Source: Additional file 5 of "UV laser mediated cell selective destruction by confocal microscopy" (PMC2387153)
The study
The authors test a method that uses a standard UV laser (351 and 364 nm) on a confocal microscope to target single chosen cells in living Drosophila and in cultured cells, then follow them by time-lapse. In the fly work a single pixel in the nucleus is normally irradiated for 20 s with a 63x objective.

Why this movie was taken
It is one of the control experiments in the fly wing epithelium (probably pupal; the stage is not given for this movie). GFP is expressed ubiquitously under an actin driver (title card: act::ncGFP; nc means nuclear and cytoplasmic), so green marks both nucleus and cytoplasm of the epithelial cells. Two wing epithelial cells were targeted with the UV laser; their positions are not marked in the frames supplied here. Single panel, one green channel. The file opens with a title card giving a frame interval of 2 min and a total length of 34 min; a clock in minutes is printed at top left, reading 32' in the last frame. No scale bar is visible.

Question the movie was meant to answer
How do the GFP signal and the arrangement of targeted and non-targeted cells compare over time around the UV irradiation?

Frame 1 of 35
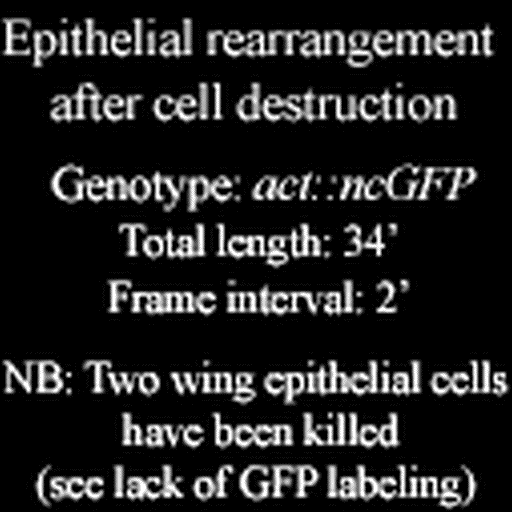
The fly wing epithelium is a sheet of tightly packed polarised cells, each held to its neighbours near the apex by E-cadherin adherens junctions backed by contractile actin and myosin, with septate junctions sealing the sheet below. Each cell carries part of the sheet's tension, so losing one unbalances forces on those around it. In other epithelia, neighbours of a dying cell typically stretch inward or tighten an actomyosin ring, squeezing it out and joining over the gap so the barrier holds.

Here the actin driver makes every cell produce GFP that fills nucleus and cytoplasm, so the signal reports cell bodies, not junctions. A cell can go dark because its membrane ruptures and soluble GFP leaks out, because its proteins are degraded, or because the laser simply bleaches it. Darkness alone therefore does not prove death; neighbours closing over the dark site would be stronger evidence, while intact cells alongside would show that the damage stayed confined.

No tissue is visible yet: this is the title card. It states that two wing cells have been killed and lack GFP, and announces epithelial rearrangement, but does not say when the laser acted relative to the recording. Those are the authors' claims, which the coming frames must test.

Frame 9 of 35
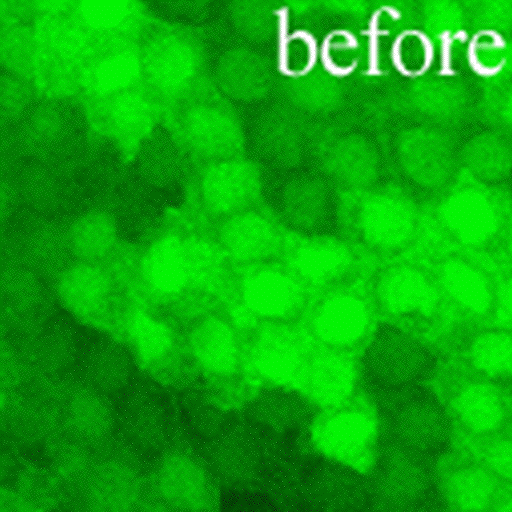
Before the laser acts, the wing epithelium is an intact, closely packed sheet. Rounded nuclei sit almost shoulder to shoulder within thin rims of cytoplasm, and no gap or rounded-up, dying cell is obvious. GFP fills both compartments but is stronger in nuclei, probably because it passes through nuclear pores and nucleoplasm lacks the organelles that exclude it from cytoplasm; a nuclear-targeting sequence could add to this.

GFP content varies widely. Strongly labelled cells form contiguous patches with sharp edges against faint neighbours, so each cell's membrane is retaining its own soluble GFP. The patches may reflect shared lineage or differing driver activity, while some faint cells may lie partly outside the optical section.

Because dim cells already exist before irradiation, a killed cell must be recognised by losing GFP it has here.

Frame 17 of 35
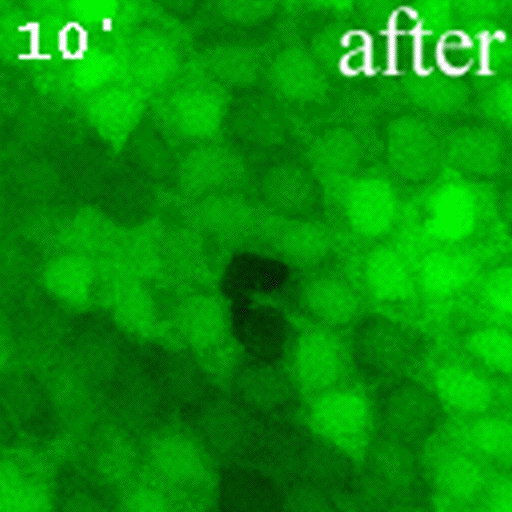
Two adjacent cells have lost nearly all their GFP from nucleus and cytoplasm alike by the first view labelled "after" (clock 10 min; the delay since the laser is not stated). Following the surrounding pattern through a small tissue drift, they correspond to strongly labelled cells in the "before" view, so this is true loss. Their sharp, angular outlines suggest that neighbours still border them; neither has visibly fragmented.

Membrane rupture would empty both compartments, but so could bleaching: soluble GFP exchanges between nucleus and cytoplasm within seconds to minutes, so a 20 s nuclear exposure can drain the whole pool. The lower cell keeps a faint rounded, nucleus-like signal, which makes complete leakage less certain there.

Surrounding cells have dimmed too, in a graded way: the nearest keep about 70% of their earlier signal, while cells two or three diameters away keep about 90%. This probably reflects partial bleaching by out-of-focus or scattered UV, which should fall off with distance, though a focus shift may contribute. These neighbours keep much of their GFP and remain packed, so obvious killing is confined to two cells. A thin labelled strip between the dark cells could be neighbouring cytoplasm, but closure is not yet evident.

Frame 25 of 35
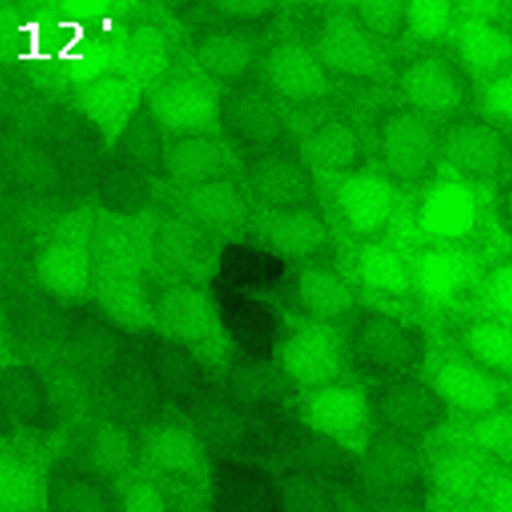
The two dark cells have neither regained GFP nor been closed over between 10 and 12 min, so the sheet shows no clear repair yet. Both still occupy roughly cell-sized, angular spaces, and the labelled strip between them persists. The lower one looks slightly longer, but the whole field has drifted and nearby nuclei have changed in sharpness, so a small focus shift could explain this.

The absence of recovery fits cells sealed off from their neighbours, since GFP is too large to pass through gap junctions. It does not settle death against bleaching, because replacing GFP by synthesis and maturation would take far longer than two minutes.

Inside the upper cell, one side stays darkest, perhaps a nucleus or vacuole that holds less residual signal. Bordering cells keep their GFP and packing without visibly stretching inward. The dark cells, or their remains, probably still fill their places, while any actomyosin response in the neighbours would be invisible to this reporter.

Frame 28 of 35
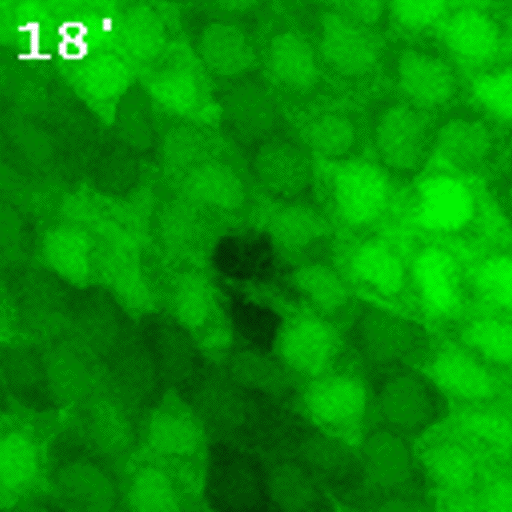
The sheet has begun to rearrange, but only after a pause. Until 14 to 16 min the dark cells hold their size or spread slightly, and the thin strip that entered between them at 12 min fades rather than advances. Closure then starts: labelled cytoplasm, probably from neighbouring cells, reappears as a ragged, broader strip at 16 min, and by 18 min it almost completely separates the two cells. Between 16 and 18 min the combined dark area falls by 15 to 20%. The upper cell becomes rounder, and the lower shortens to a blunt wedge whose nucleus-like signal is no longer distinct.

The dark cells are probably shrinking or losing adhesion, letting neighbours push thin protrusions between them. The ring of bordering nuclei has not drawn in measurably beyond a few percent, so at this stage cell edges seem to be moving more than whole cell bodies. Simple bleaching would not explain this change, and returning GFP should brighten the dark cells evenly, so damage or death becomes more likely. Nearby nuclei also change in sharpness, however, so a focus shift may account for some of the apparent shrinkage.

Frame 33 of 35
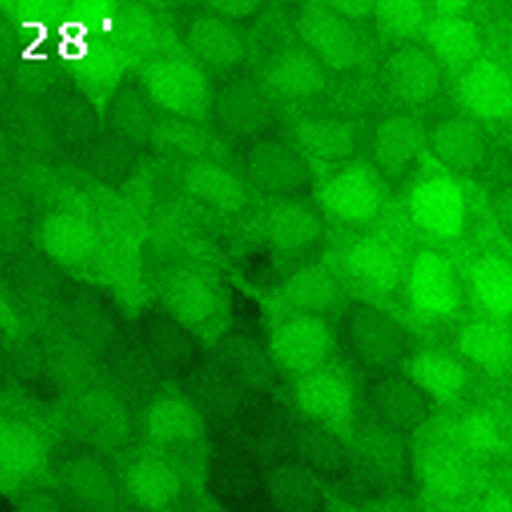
The sheet is closing over both dark cells, and fast. The shrinkage that began after 16 min runs on steadily: the dark area loses about another fifth by 20 min and a third or more between 22 min and 18 min's remaining half, so by 24 min it is roughly 30 to 50% of its peak size. The two sites then differ. The lower wedge holds nearly constant from 24 to 28 min, while the upper patch roughly halves again to a small spot. The upper cell fills in patchily as well as from its edges, which suggests neighbouring cytoplasm spreading over or under it rather than GFP returning evenly. The strip between the cells has tightened into a thin, persistent process, apparently continuous with the cytoplasm of a bright neighbour.

The bordering nuclei keep their GFP but draw in modestly: the area they enclose falls by roughly 12 to 17% from 18 to 28 min, against only a few percent for a wider ring. Neighbours therefore probably both extend their edges and shift their cell bodies slightly inward. Sustained shrinkage in an otherwise recognisable field makes a focus shift a weaker explanation than at 18 min, and favours death over bleaching. In the fly epidermis, a photoablated cell delaminates while neighbours seal the gap (PMC9845895); one optical plane cannot show whether these are extruded, shrunken or engulfed.

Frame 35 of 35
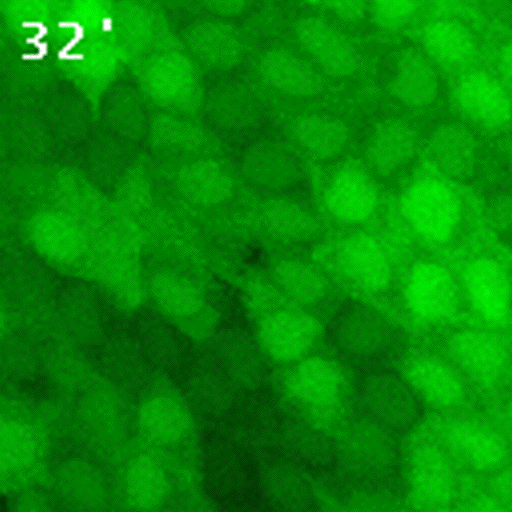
The sheet has almost closed over both dark cells at this level by 32 min. The upper one, a small spot at 28 min, shrinks at each time point to little more than a speck, so closure continues slowly after the fast phase. The lower wedge loses contrast rather than narrowing, until it is barely darker than the weakly labelled cells beside it. Thin cytoplasm from neighbours has probably spread across its remains, though a slight focus shift, suggested by changes in nuclear outlines, could contribute. The process between the two sites persists but is fainter.

Bordering nuclei have stopped drawing in and keep their GFP, and no further cell goes dark, so visible killing stayed confined to two cells. This last stage therefore looks like reshaping of the neighbours' edges, following the modest inward shift of their cell bodies before 28 min. Death remains the better explanation than bleaching, but whether the junctions have resealed, and where the remains went, cannot be read from cytoplasmic GFP in one plane.

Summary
The wing epithelium keeps its barrier because tightly joined cells share tension, and it can replace a lost cell by reshaping the neighbours. Before irradiation the sheet was intact, with GFP in nuclei and cytoplasm at very different levels from cell to cell. By the first view labelled "after" (clock 10 min; the exact delay since the laser is not stated), two adjacent cells had lost nearly all their GFP. They stayed dark and cell-sized, even spreading slightly, until 14 to 16 min. Labelled cytoplasm, probably from neighbours, almost separated them by 18 min. The dark areas shrank fastest from 16 to 22 min, then slowly, the upper continuing while the lower held, leaving a small spot and a wedge at 28 min and little more than a speck and a faint wedge at 32 min. Bordering nuclei kept their GFP and drew in modestly between 18 and 28 min, enclosing roughly 12 to 17% less area, so neighbours probably extended their edges and also shifted slightly inward. Lasting GFP loss followed by closure favours death over bleaching. Junction resealing and the fate of the remains were not visible.

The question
The movie answers this partly. Comparing frames 9 and 17, both targeted cells lose nearly all their GFP, while non-targeted cells keep theirs, although the nearest dim to about 70% and those two or three cells away to about 90%. Frame 25 shows no recovery. Frames 28 to 35 show labelled cytoplasm replacing the dark areas while surrounding cells stay packed and close in slightly, so visible loss remains confined to two cells and the local arrangement changes around them. In the authors' bleaching control (Additional file 3), a strongly bleached glial cell reappears and divides; the dark wing cells show no such even recovery, though the cell type and laser differ. The targets are inferred from their darkness because no marks are supplied. Without a membrane, junction or death marker, or depth information, death is likely but unproven, and some closure could reflect focus changes. Delayed death of neighbours after 32 min is untested.

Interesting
1. A thin process lies between the two sites and persists to 32 min. It could be a neighbour's protrusion helping closure, or cytoplasm squeezed between the remains. In cultured MDCK sheets, neighbours send Rac-dependent basal lamellipodia beneath a laser-killed cell and seal it basally within about 30 min (PMC7810754). I am moderately sure the process is neighbour cytoplasm and unsure of its role. Mosaic membrane and actin labels in z-stacks would identify its owner; blocking Rac or Cdc42 in that cell would test its function.

2. Closure starts only after a pause, then runs fast from 16 to 22 min and slows. This could reflect late loss of adhesion or delayed actomyosin assembly; in the fly notum, actomyosin enriches only in the last 10 min of extrusion (PMC9233712). I am fairly sure of the timing but not the cause. Imaging E-cadherin and myosin II, with Rho kinase inhibited, would separate these; a bleaching-only control in this epithelium should not close.

3. Away from the targets, a strongly labelled cell with a pointed end, already present before irradiation, tapers to a thin spike by 22 min, looks shorter at 26 min and is thin again at 28 min. It may be a basal or lateral protrusion, unrelated to damage (pupal wing cells at some stages carry both; PMC10897427), or a focus effect, which its coming and going makes more likely. My confidence is low. Z-stacks of membrane-labelled clones in unirradiated wings would tell.

